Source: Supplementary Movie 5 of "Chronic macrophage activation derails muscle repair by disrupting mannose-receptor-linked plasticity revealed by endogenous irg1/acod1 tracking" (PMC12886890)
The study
The authors amputate part of the tail, including skeletal muscle, of zebrafish embryos at 2 days post-fertilization and film immune cells in the living animals. They compare normal fish with fish lacking nlrc3l, a mutation known from earlier work to cause inflammation without any infection or injury.

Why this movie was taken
It shows a homozygous nlrc3l mutant (label: nlrc3l (–/–)) at 24 hours post-amputation (hpa); a separate movie shows a heterozygous control. Green is irg1-KI:GFP, GFP inserted at the irg1/acod1 gene, a macrophage activation gene, used here to mark macrophages. Red is lyz:mCherry, marking neutrophils. Single panel: a 3D view of a confocal stack (3 µm steps, 108 µm deep, 40x objective) inside a grid box. One stack every 2 min; the printed clock runs from 0:00:00 to 0:59:59. Scale bar 50 µm. In the first frame, a boxed 1 with pink arrows marks macrophages the authors assigned to one behavioural category; the white curve and asterisk are not explained in the available text.

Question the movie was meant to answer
How do macrophages and neutrophils in the injured mutant tail look, move and arrange themselves over about an hour?

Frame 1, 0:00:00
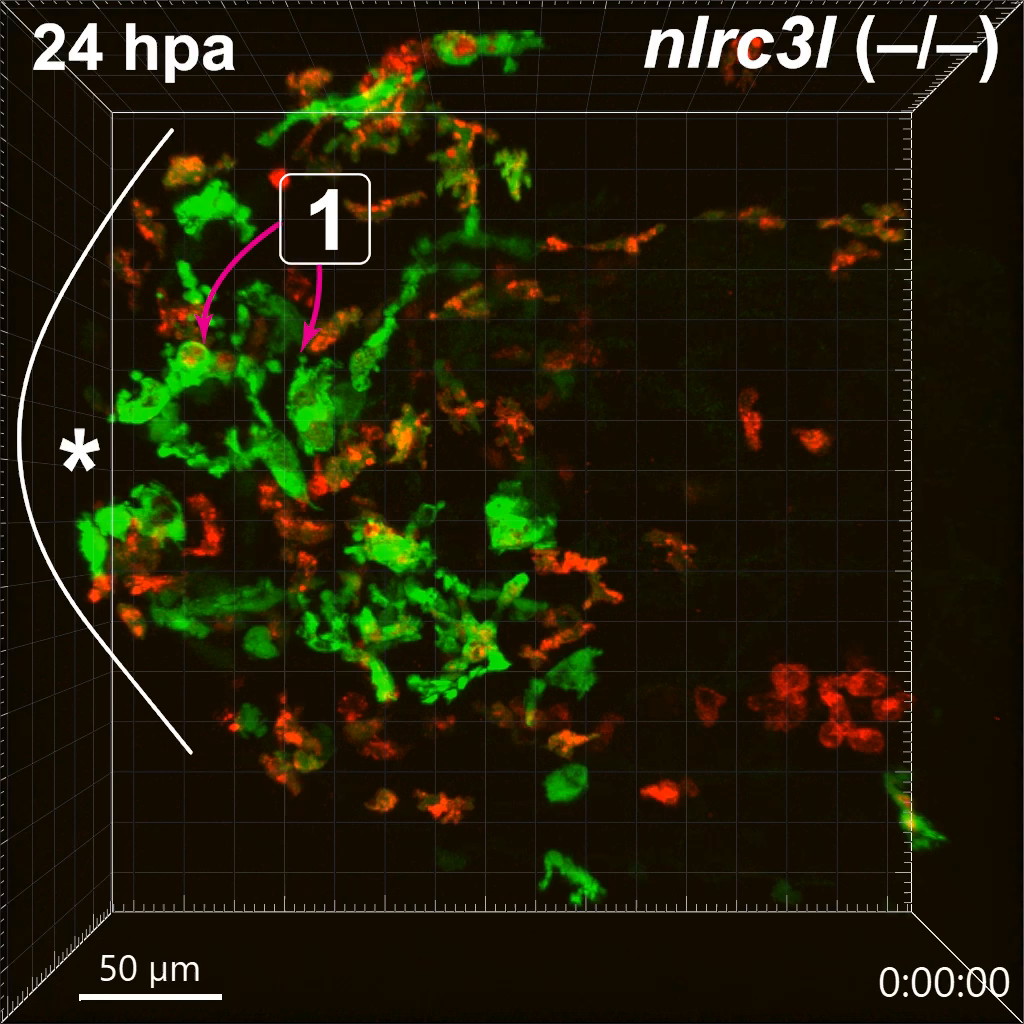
The amputated tail is a regenerating wound in which two innate immune cell types have gathered. Normally, damaged muscle and epidermis release signals that draw in neutrophils first. Macrophages then clear debris and dying cells, and inflammation usually subsides as the tissue regrows. Irg1 makes itaconate in activated macrophages. nlrc3l normally restrains them: uninjured mutants already switch on irg1 in macrophages, while uninjured siblings do not (PMC9110401). Here irg1-KI:GFP therefore reports activation, but not activation by the wound alone.

At 24 hpa the stump is still heavily inflamed. GFP-bright macrophages gather behind the white curve, which probably traces the wound margin, and become sparse toward the trunk. Many are large, ruffled or elongated, and several touch to form a ring around an unlabelled space about 25 µm wide, perhaps enclosing damaged tissue. lyz:mCherry neutrophils are abundant among them, mostly irregular in shape as if motile, while a rounder group sits farther from the wound, probably in ventral blood-forming tissue.

One arrowed macrophage surrounds a round mCherry-containing body, consistent with an engulfed neutrophil or its remains. Other mixed-signal cells could reflect uptake, co-expression of both reporters, or overlap in depth. In the heterozygous control filmed at this stage, macrophages pack the stump far more densely and neutrophils are few, so the mutant's open macrophage array and neutrophil excess probably reflect nlrc3l loss, though one animal of each proves little.

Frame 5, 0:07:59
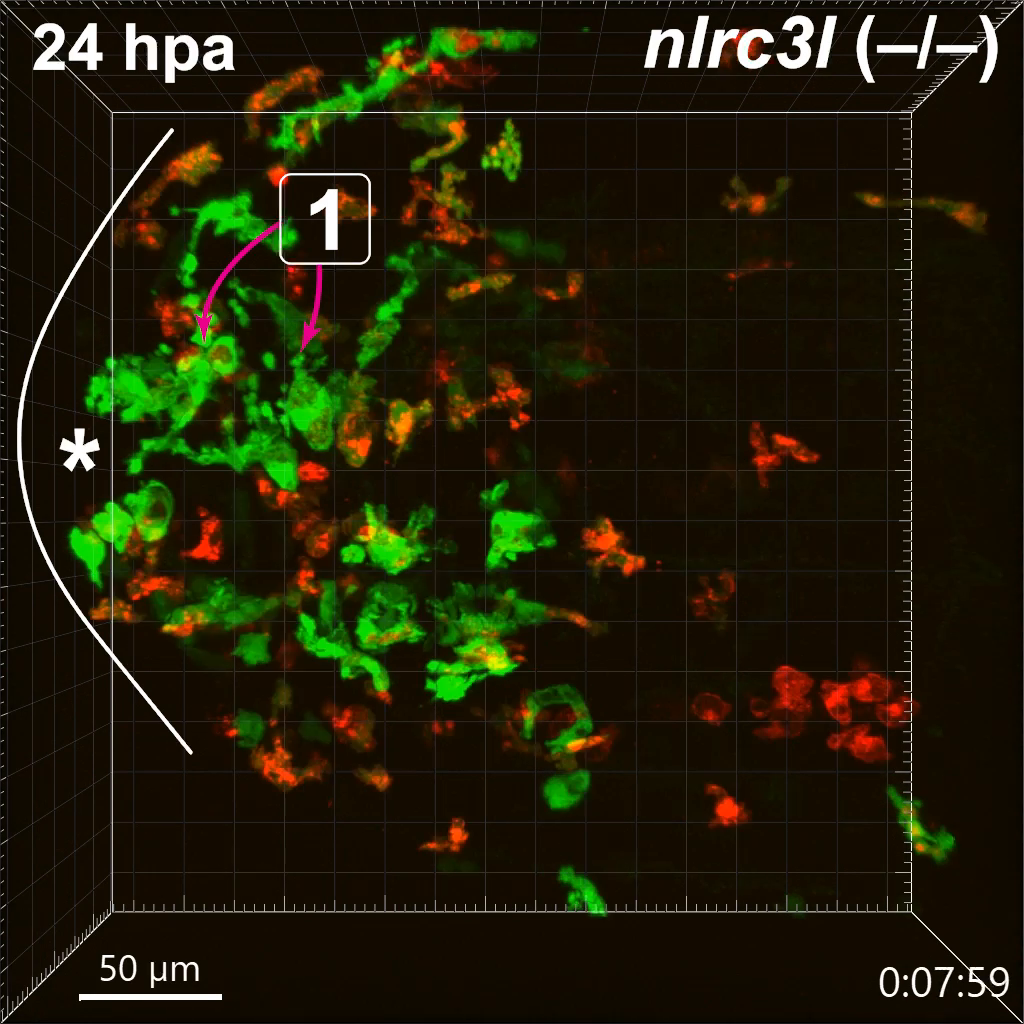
The two cell types are dividing the work differently: many large macrophages hold their positions and reshape, while neutrophils travel between them. The macrophage ring described earlier loosened within about four minutes. Its wound-side cell drew away from the lower one and spread, so the ring was a brief arrangement of moving protrusions rather than a stable enclosure.

The macrophage at the left arrow still carries round, GFP-rimmed bodies with mCherry inside as it changes shape. That persistence favours engulfed neutrophil material over chance overlap in depth. A compact ventral macrophage opened into an arch and then a thin-walled ring around an unlabelled space, perhaps a large vacuole or a cup wrapped around unlabelled debris.

Several neutrophils beyond the cluster crawled trunkward, two by roughly 20 µm, and another pair came into apparent contact. The rounded ventral group barely moved, so tissue drift cannot explain this. They may be leaving the wound or simply patrolling.

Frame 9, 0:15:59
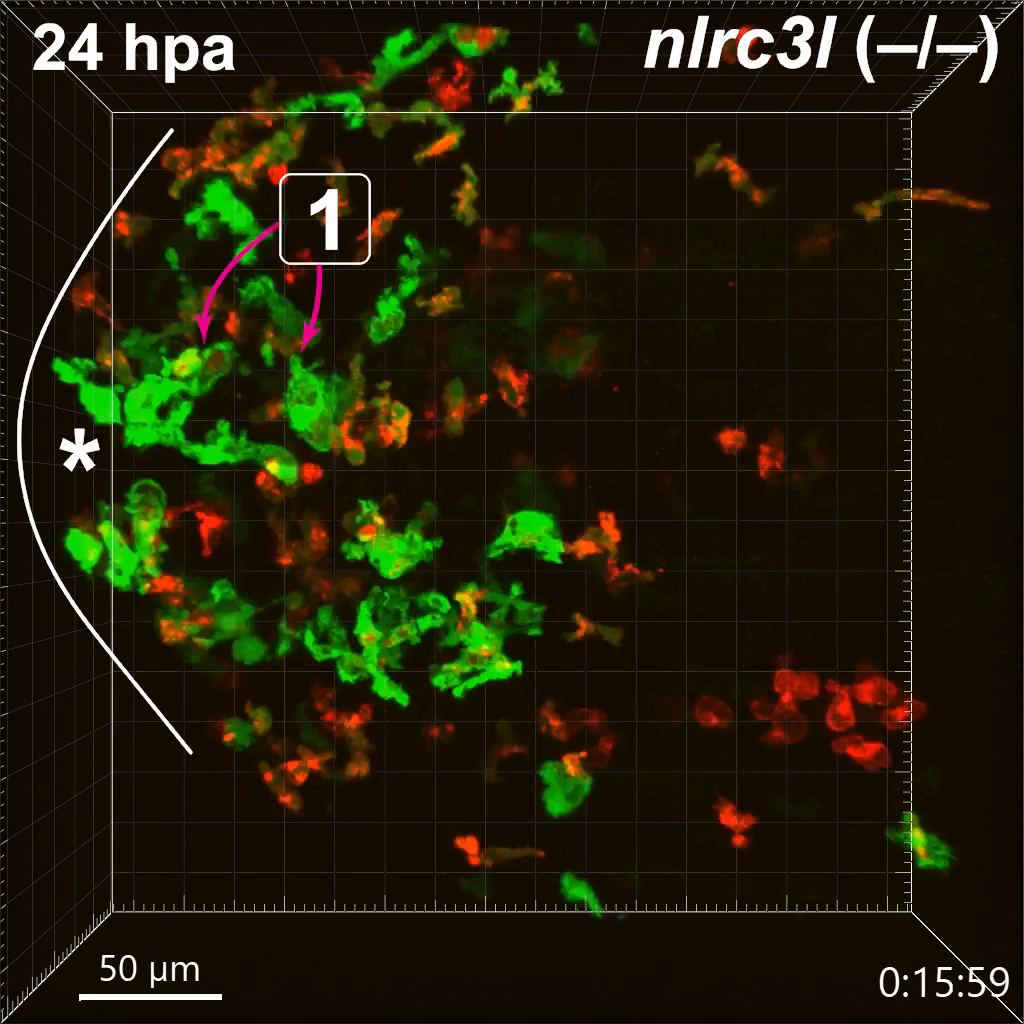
The wound macrophages keep rebuilding their contacts. Near the asterisk, the upper macrophage advanced about 10 µm toward the probable wound margin while its lower neighbour's thin process thickened, and the engulfing macrophage and that lower neighbour now look joined. Whether they truly touch or only overlap in depth is unclear. A macrophage nearer the dorsal side withdrew its long process and became compact. Such extension and retraction probably reflects actin-driven probing of damaged tissue.

The cell at the left arrow retains its mCherry-containing bodies, consistent with cargo not yet digested. A new mixed-signal spot appeared where the lower macrophage abuts neutrophils, possibly early uptake, though overlap could explain it. The ventral ring collapsed within about four minutes beside its compact neighbour, which favours a transient cup or fold over a lasting vacuole.

Neutrophil traffic is not simply outward: one of the cells that had crawled trunkward turned round, crawled about 30 µm back toward the wound at roughly 4 µm/min, and met another. A reversal by a single cell fits local patrolling better than a uniform exit.

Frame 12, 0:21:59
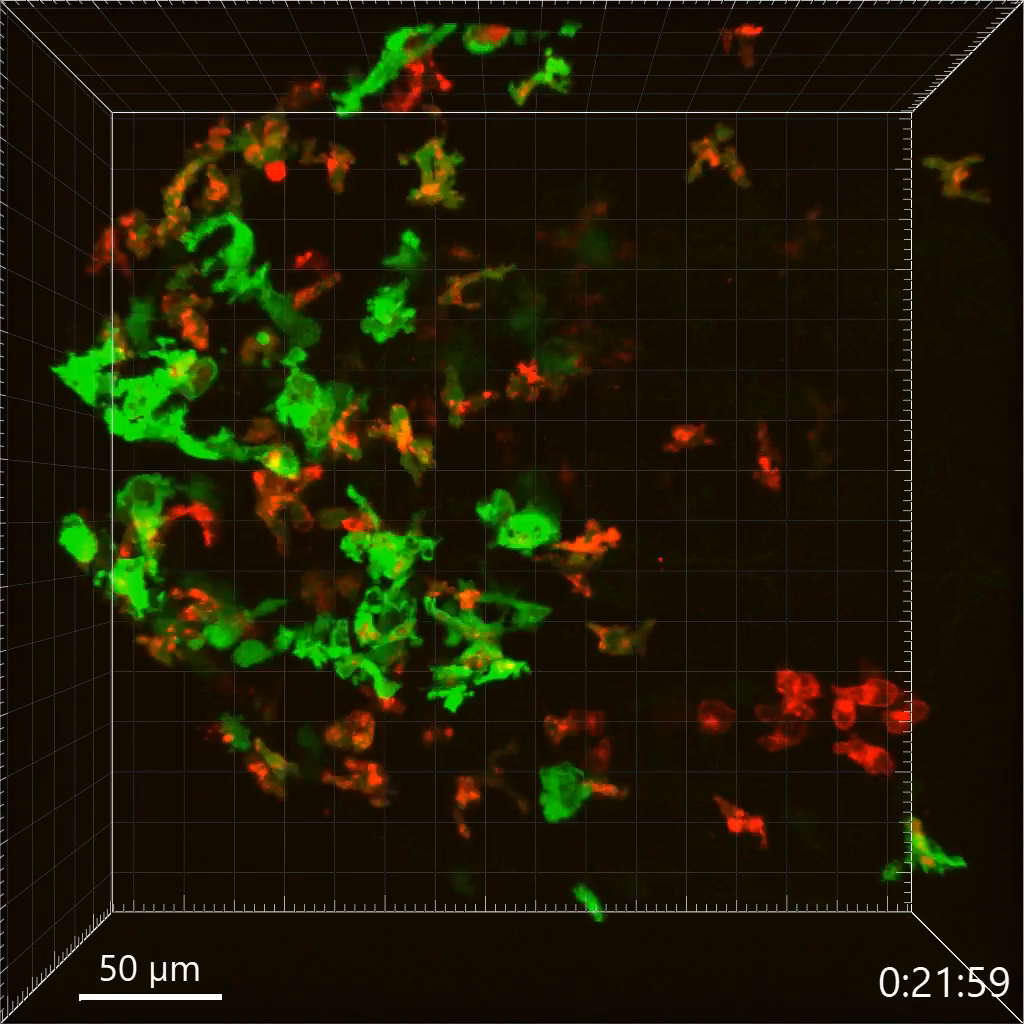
The engulfing macrophages are holding on to their cargo. The formerly arrowed cell nearest the wound still carries a round, GFP-rimmed body, about 12 µm across, with mCherry inside, and a smaller, mCherry-brighter one against it. The mixed-signal spot in its neighbour's long process has also stayed at the tip for six minutes while the adjacent neutrophils changed shape, which favours uptake over chance overlap. Neither shows clear digestion.

Above them, the compact dorsal macrophage opened into a hooked arch within about four minutes, its tail apparently reaching a dimmer macrophage, probably by new actin-driven protrusion. Contacts are also lost: two macrophages below the asterisk's former position drew apart.

Several branched cells away from the wound carry both signals throughout as they move and reshape. This suggests co-expression of the reporters rather than a discrete meal. Bleed-through is an unlikely cause, because the rounded ventral neutrophils are at least as rich in mCherry yet show little GFP signal. Of the two neutrophils above the rounded ventral group, one crawled about 15 µm woundward, leaving its partner almost in place, again fitting local patrolling.

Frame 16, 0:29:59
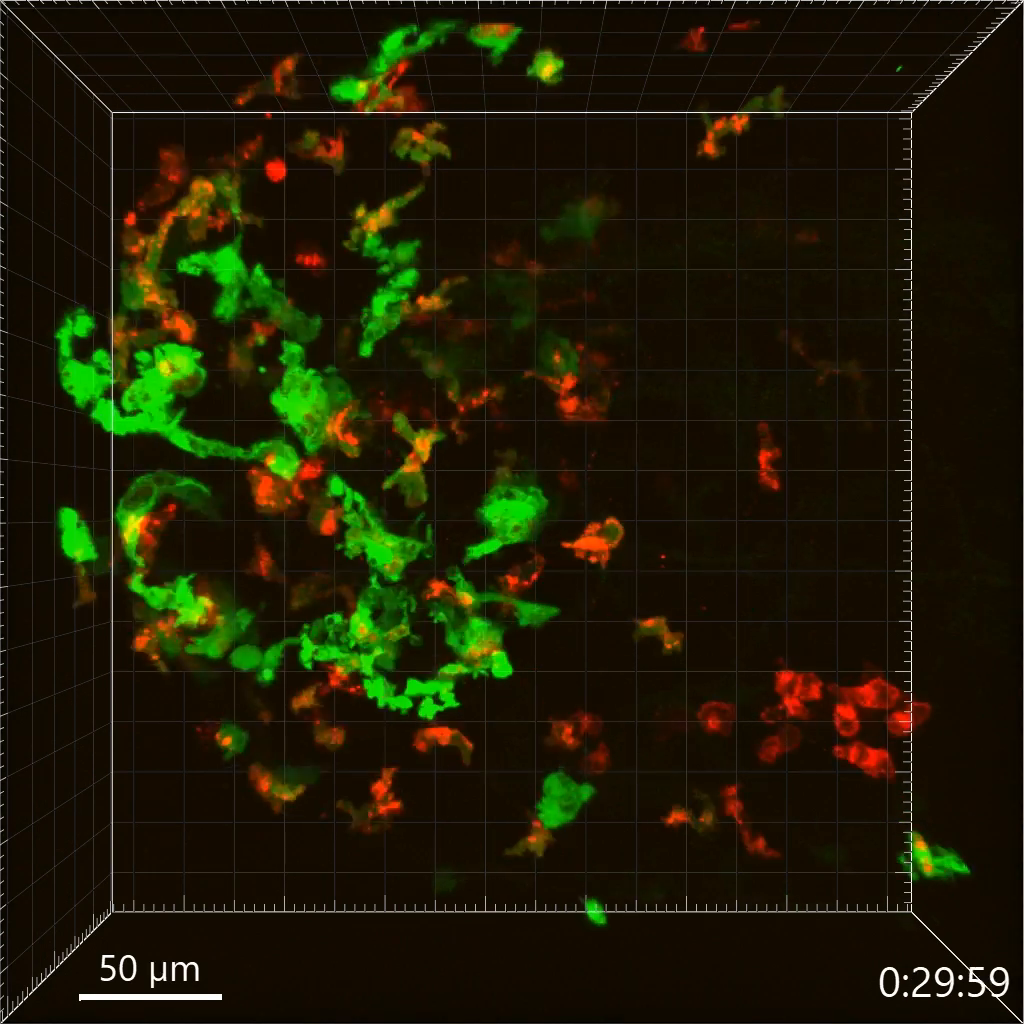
The macrophages at the wound are now stretching into long arcs. Below the engulfing pair, the macrophages along the probable margin lengthened into a crescent about 45 µm long, bordering an unlabelled space; damaged tissue or an extruded notochord remnant may lie there. A curved neutrophil drew in against the crescent's inner face within about six minutes. Their signals overlap, suggesting contact but not yet engulfment. Further ventrally, macrophages closed gaps to form a scalloped chain, while the dorsal hook folded back into a compact, branched body.

The mixed-signal tip of the long process still sits beside a tightening neutrophil clump, with no clear digestion. A nearby double-signal cell rounded up, then branched again within about four minutes, so it is probably a living cell rather than a corpse.

One trunkward neutrophil apparently crawled roughly 35 µm woundward, at 4–5 µm/min, to join others while its neighbour stayed put. Recruitment therefore continues alongside local patrolling.

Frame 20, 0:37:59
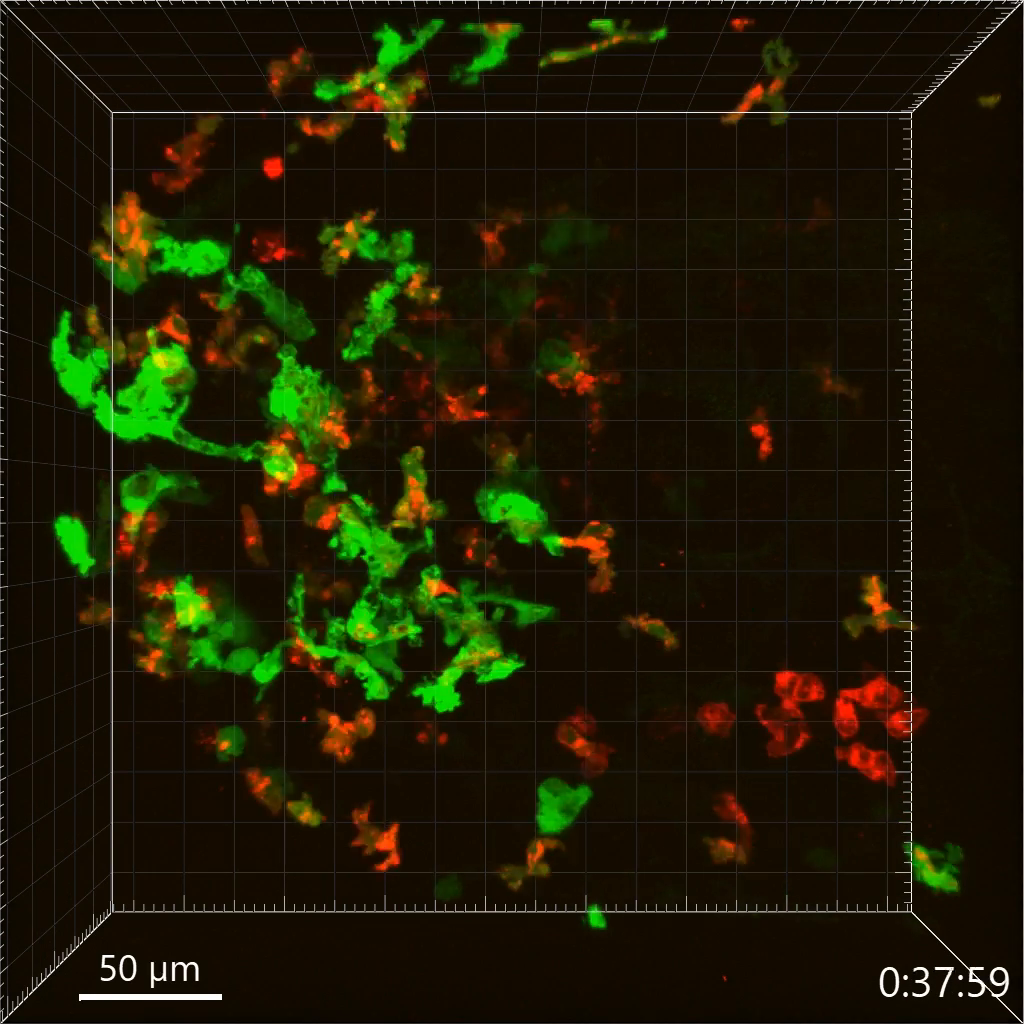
The macrophages are letting go of some targets while keeping others, and one begins to migrate. Within about two minutes the wound-edge crescent split, and its upper macrophage shrank into a compact body. The curved neutrophil inside it was left outside both cells, so that overlap was passing contact, not engulfment. The scalloped ventral chain also opened gaps. The dorsal macrophage that had hooked and folded now stretches toward the wound margin, draws in its trailing process and has shifted about 10 µm, probably by protruding in front and contracting behind.

The engulfing macrophage keeps both mCherry-containing bodies. At the tip of the long process, however, the single mixed-signal spot can no longer be picked out. mCherry now lies in clumps around and across the GFP-bright tip, continuous with neutrophils pressed against it, which weakens the case for uptake there. Trunkward of it, a large macrophage withdrew its wound-side tail, and a neutrophil's elongated front met its opposite side, probably a new contact.

Dorsally, a rounded double-signal cell stretched to roughly 40 µm, so it was alive rather than a corpse. Another apparently crawled about 25 µm woundward in the last four minutes, consistent with continuing recruitment, while the ventral group stayed put.

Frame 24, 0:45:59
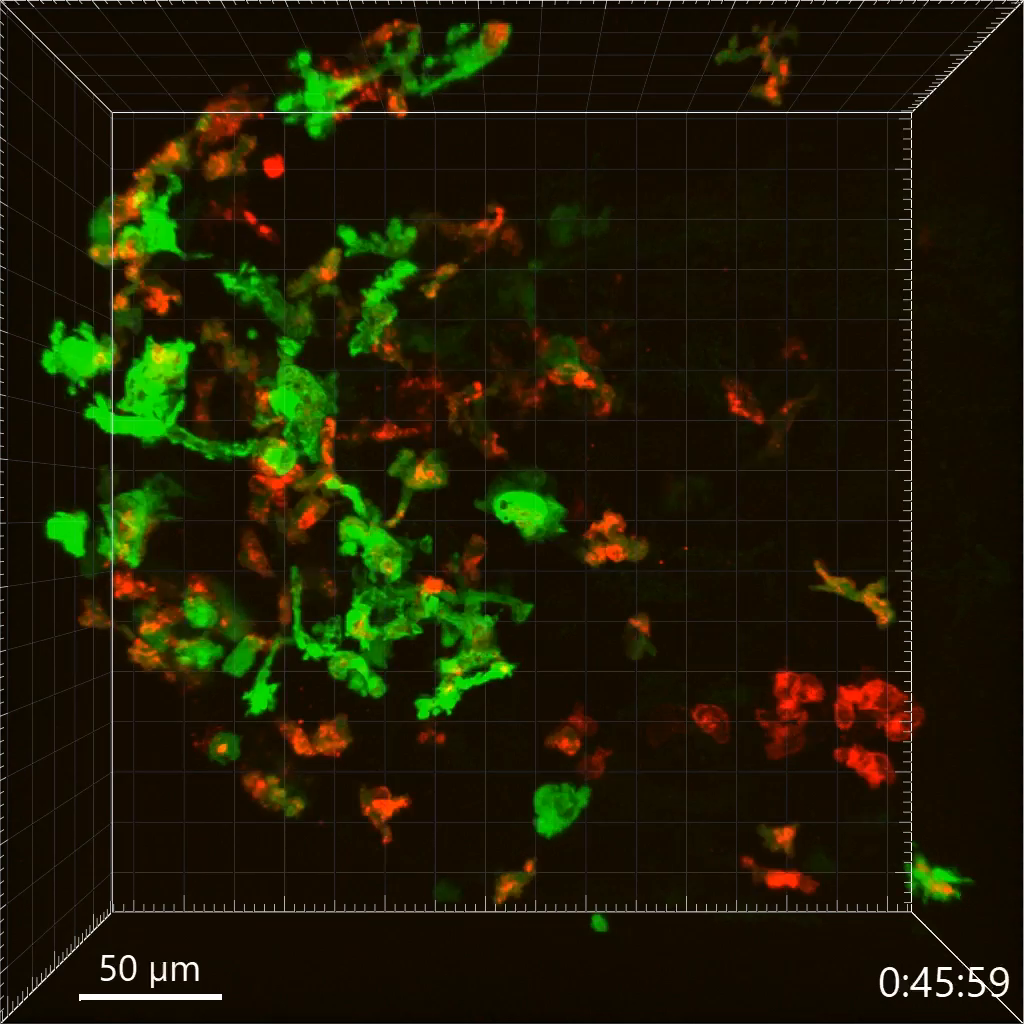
The macrophages are again breaking contacts while keeping their cargo. The foremost wound-edge macrophage, stretched against the engulfing cell eight minutes ago, fragmented its outline into knobbly lobes and then pulled into a separate, ruffled body, probably by retracting actin-driven protrusions. The engulfing macrophage still holds two mCherry-containing bodies side by side. The dimmer one is now partly hidden by the cell's own GFP but persists in mCherry, so no digestion is seen. The tip of the long process is a GFP-bright knob with neutrophils pressed round it, which looks more like contact than a meal.

The dorsal macrophage kept migrating, about 16 µm in eight minutes or 2 µm/min, and reached the clumped double-signal cells that have spread into a chain along the dorsal margin. That pace matches wound macrophages measured in an injured larval heart, where neutrophils went about twice as fast (PMC7604347). The trunkward macrophage and the neutrophil touching it separated after about four minutes, and both became compact, so that contact ended without visible uptake.

Farther trunkward, a double-signal cell rounded into a ring, then stretched to over 30 µm within about four minutes: again a living, motile cell. The rounded ventral group stayed in place.

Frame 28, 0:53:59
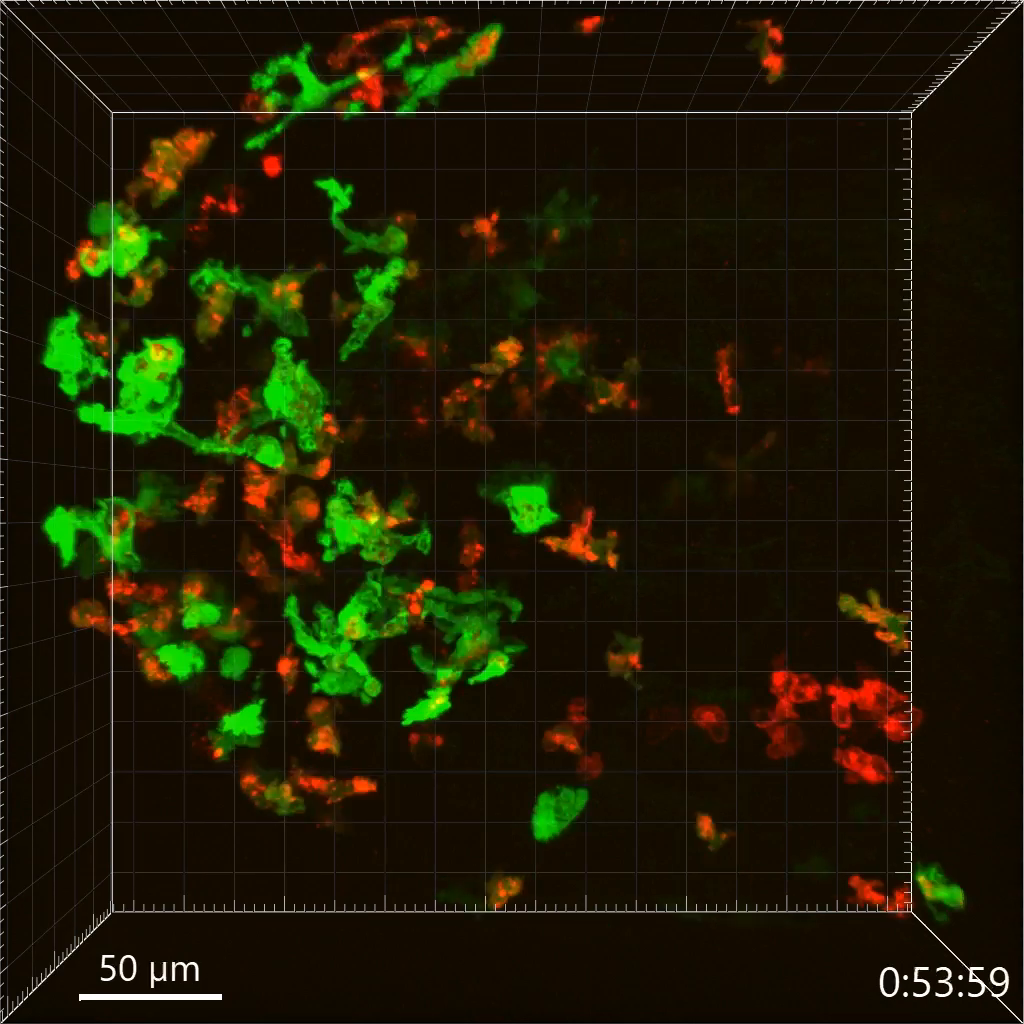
A macrophage now appears to be engulfing a neutrophil at the wound margin. The migrating dorsal macrophage crawled about another 14 µm to reach the margin and at 0:51:59 pressed a concave, GFP-bright edge against an mCherry-bright cell. Two minutes later it had withdrawn its tail and rounded up, with a closed GFP rim around an mCherry-containing body, while more mCherry remained outside. Cup, then closed ring, is the order expected for phagocytosis, perhaps of only part of the target, though overlap in depth cannot be excluded. Beside it the chain of double-signal cells broke up, its upper members gathering into a clump.

The tip of the long process lost nearly all its mCherry within about four minutes, as the adjacent neutrophils moved off. Lost overlap explains this better than digestion, since mCherry generally resists lysosomal acidity. The engulfing macrophage keeps both its bodies at undiminished mCherry. Farther back on the dorsal side, another macrophage extends a process to reach about 30 µm in total length.

Ventrally and trunkward, two neighbouring cells, one mainly mCherry-positive and one carrying both signals, crawled apart: the first about 33 µm trunkward, the other about 24 µm woundward. Opposite paths in one tissue favour local patrolling over a single guiding signal, while the rounded group again stayed put.

